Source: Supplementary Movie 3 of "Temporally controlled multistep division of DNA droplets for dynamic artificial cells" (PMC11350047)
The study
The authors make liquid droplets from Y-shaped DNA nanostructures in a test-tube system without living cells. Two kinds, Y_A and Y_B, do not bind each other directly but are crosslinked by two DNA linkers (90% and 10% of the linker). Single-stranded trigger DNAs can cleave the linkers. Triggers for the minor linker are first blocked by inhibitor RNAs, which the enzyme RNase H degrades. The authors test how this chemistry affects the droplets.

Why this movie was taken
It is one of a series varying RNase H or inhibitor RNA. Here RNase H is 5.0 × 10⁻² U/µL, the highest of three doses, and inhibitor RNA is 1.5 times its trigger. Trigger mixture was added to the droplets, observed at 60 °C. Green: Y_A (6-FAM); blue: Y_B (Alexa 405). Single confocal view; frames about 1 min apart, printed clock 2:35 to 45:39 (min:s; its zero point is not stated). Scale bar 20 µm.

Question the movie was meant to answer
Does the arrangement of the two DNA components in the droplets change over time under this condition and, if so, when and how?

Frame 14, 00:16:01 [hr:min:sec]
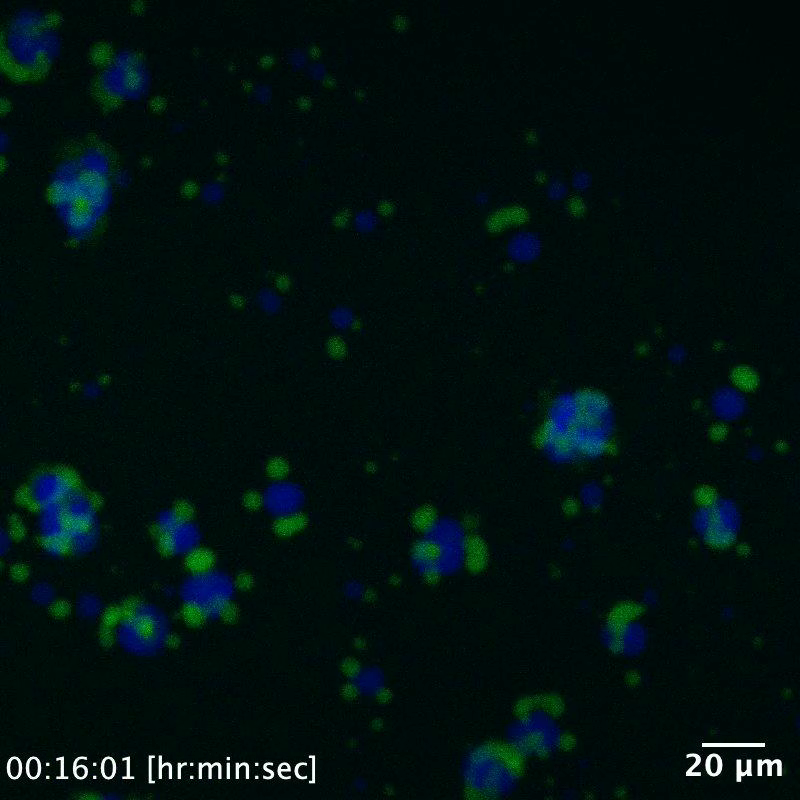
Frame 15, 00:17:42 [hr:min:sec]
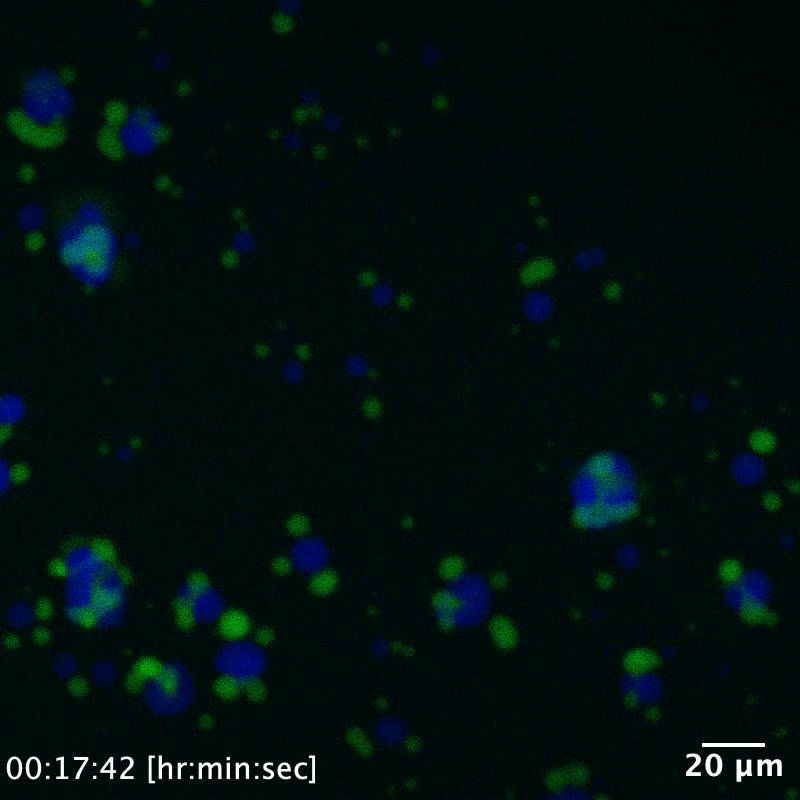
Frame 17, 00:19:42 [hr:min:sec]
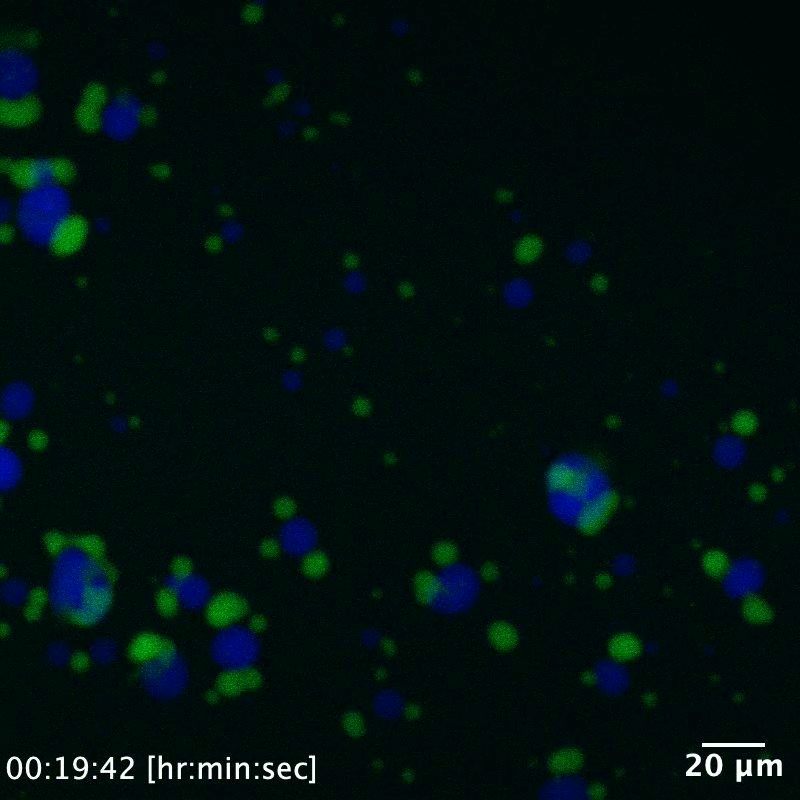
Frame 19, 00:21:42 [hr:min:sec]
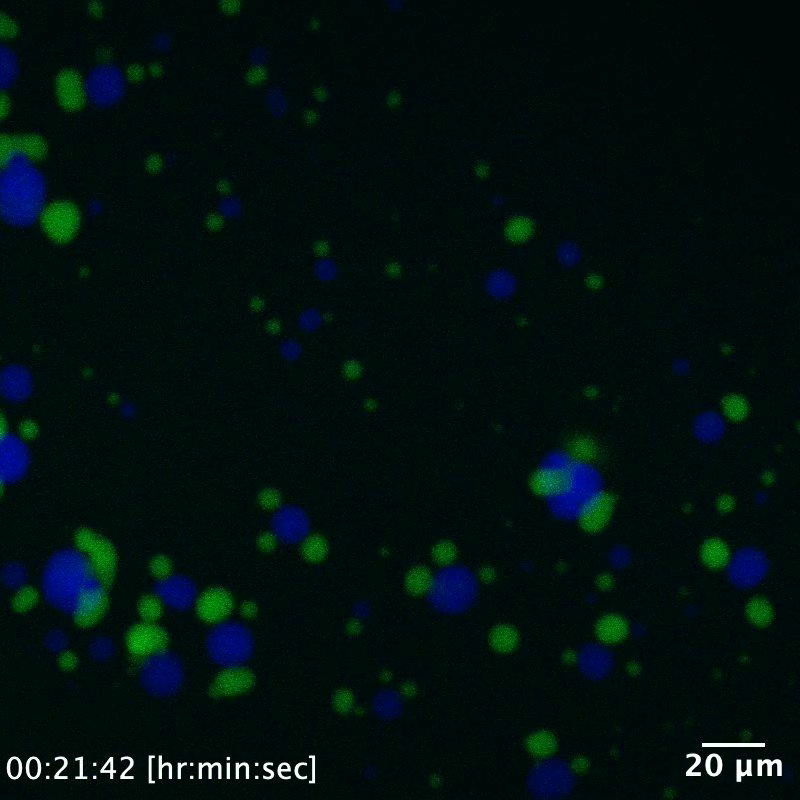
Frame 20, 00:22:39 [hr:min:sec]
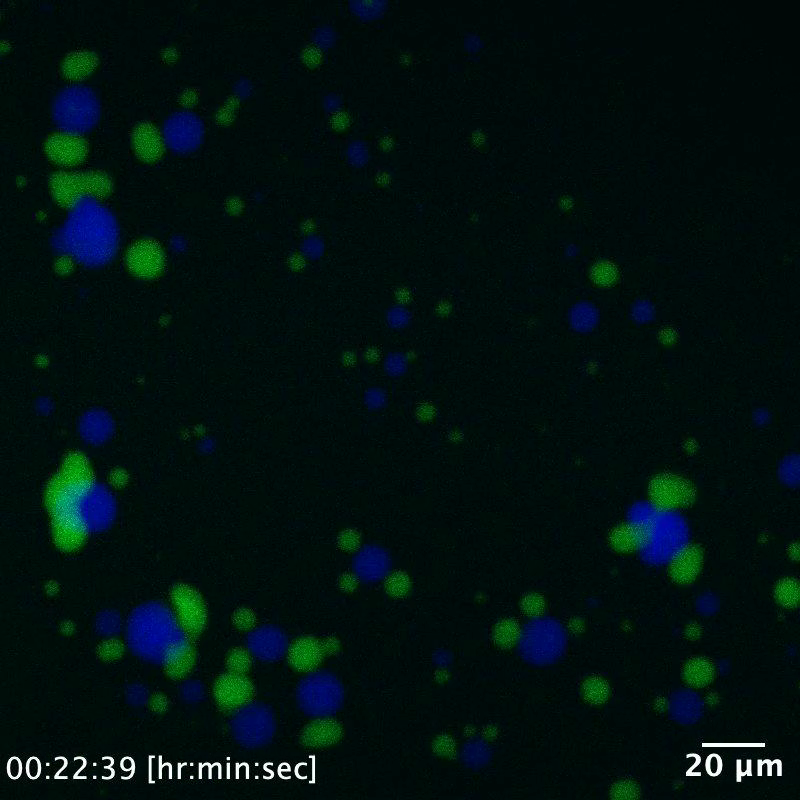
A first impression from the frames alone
A 'colloidal molecule' of one Y_B and three Y_A bodies travels and turns as a unit for about 30 minutes. Frames: one mid-sized parent droplet becomes a Y_B core with three separate Y_A beads by 16:01, and the same AB3 arrangement is still recognisable at 45:39. Its three beads go from above/left/below-right (frame 14) to upper-left/lower-left/right (about frames 28-29), as if the group had turned together, and between frames 35 and 43 it moves roughly 30 µm (my reading from the sheets) while large bodies stay put. A Y_A/Y_B doublet near the right edge also appears to stay paired from about frame 13 to the end while drifting. Known physics: free micrometre-scale bodies in a water-like medium should diffuse apart over tens of minutes. Inference: a weak unlike attraction (a few surviving minor linkers, depletion, or incomplete cleavage at the contact) may persist after mixing is abolished, so demixing, loss of wetting and true unbinding may be distinct stages. Shared flow and hindered near-wall diffusion are the main alternatives. Other unlike pairs do separate, so bonding would be heterogeneous.

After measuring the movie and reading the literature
Divided DNA droplets often stay stuck together
After a mixed DNA droplet separates into blue and green droplets that look fully divided, many blue-green neighbours remain in contact for tens of minutes, and one blue droplet with three green ones drifts and turns as a nearly rigid group.

What cannot be answered here comes first. The cause of the sticking is untested: there is no linker-free control, no late excess trigger, no linker label and no 3D tracking. One indirect test, whether old contacts hold better than new ones, came out positive in a loose form and not in a strict one.

What is seen is clear. One blue (Y_B) droplet with three green (Y_A) droplets keeps its composition from 16:01 to 45:39. Over frames 20-43 the core moves 102 um while core-bead distances vary by 0.1-0.3 um; unlike mobile pairs at a gap of 5-8 um change distance by 2.7 um per frame. The beads turn together (step correlation 0.84-0.94) and angles between them change less than the cluster turns. The drift itself is ordinary, shared with most small bodies. The doublet near the right edge also stays paired.

The cluster is not alone. Of touching unlike pairs that are really moving, 27 of 31 stayed together for the length of their joint track, in this movie 10 of 11. Rigid turning, however, is claimed only for the AB3; other clusters vary.

Why do they stick? If linker left at the parental interface is responsible, new contacts should fail. With two touching frames required, 8 of 120 existing contacts parted against 10 of 17 new ones; among mobile pairs, 4 of 31 against 4 of 6. With three frames required and mobile pairs only, it was 4 of 31 against 1 of 3, p = 0.39. Brief passes in one focal plane may be near misses, so generic weak attraction stays a close rival. One new contact did last (e2). The three-component movies disagree: S6 favours delayed-linker pairs staying, S7 partly does not. Fig 2g, without delay, shows gaps; Supplementary Fig 3 shows late contacts under several conditions.

The paper's Fig 4 shows touching products, and its division ratio counts colour overlap, so it calls them divided. I found no discussion of adhesion in the passages searched. The nearest paper opened, PMC13507995, reports contact of unlike DNA droplets under PEG crowding; Jeon and colleagues' work on DNA-liquid adhesion was not opened. The result is a new case of a known kind: demixing and detachment are separate here. The cause remains open.

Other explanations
1. Generic weak A-B attraction (depletion, salt or Mg2+, loose strands), or contacts that strengthen with time; about 0.4. For: e2 in this movie sticks after an approach from about 10 um and lasts 9 frames to the end of its track; fresh contacts that survive three frames part in only 5 of 11 cases overall and 1 of 3 among mobile pairs; PEG makes orthogonal A and B DNA droplets touch (PMC13507995). Against: two-frame contrast above; no PEG in the Methods passages read.
2. Shared flow or hindered near-wall motion with no bond; about 0.07. For: drift is shared. Against: distance fluctuations and collective rotation. Settled pairs prove nothing.
3. Thin A remnant on the B surface acting as glue; about 0.08. For: in e3 an incoming green seems to fuse with a tiny green already on the blue and is then held. Not resolvable here.
4. Image or tracking artefact for the AB3: excluded by eye in every sheet; it moves every frame.

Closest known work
Nearest opened: PMC13507995 (passages). Same: non-complementary A and B DNA droplets at 60 C touch without fusing. Different: contact is induced by PEG 7.5k crowding at equilibrium; no linker cutting. What is left as new is only that lasting A-B contact follows linker-cut division in this system, with tracked persistence.
Not opened: Jeon, Nguyen & Saleh 2020 (J Phys Chem B, 'Sequence-controlled adhesion and microemulsification in a two-phase system of DNA liquid droplets'), not found in the open library and known only from reference lists. By title it makes controlled adhesion between DNA liquids known; it could also cover more.
Also opened by passages: PMC11289419 (orthogonal RNA condensates, no adhesion between them in passages returned); PMC10044877 (no match for adhesion or contact).

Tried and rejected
- Dependence on contact history as a firm claim: withdrawn. It does not survive the stricter mobile-only, three-frame test (4/31 against 1/3, p = 0.39). The earlier pooled one-frame figure (14/127 against 21/30) is inflated by brief passes.
- 'Travels as a special unit': most small bodies share the drift.
- First census of new bonds: 8-53 is an identity swap with 10-53, and 10-53 begins by apparent fusion with a bead already on the core. Both removed in a check.
- Some 'breaks' have negative gaps (33-58) and look like mask merging; left in.
- General rigidity: only the AB3 is claimed; other clusters vary.
- Settled pairs, most of those in S1 and S4, are weak evidence of a bond.
- No RNase H or inhibitor trend claimed: one movie each, different clocks.
Tests needed but not possible from these files: linker-free A and B droplets, late excess trigger, linker imaging, 3D tracking.

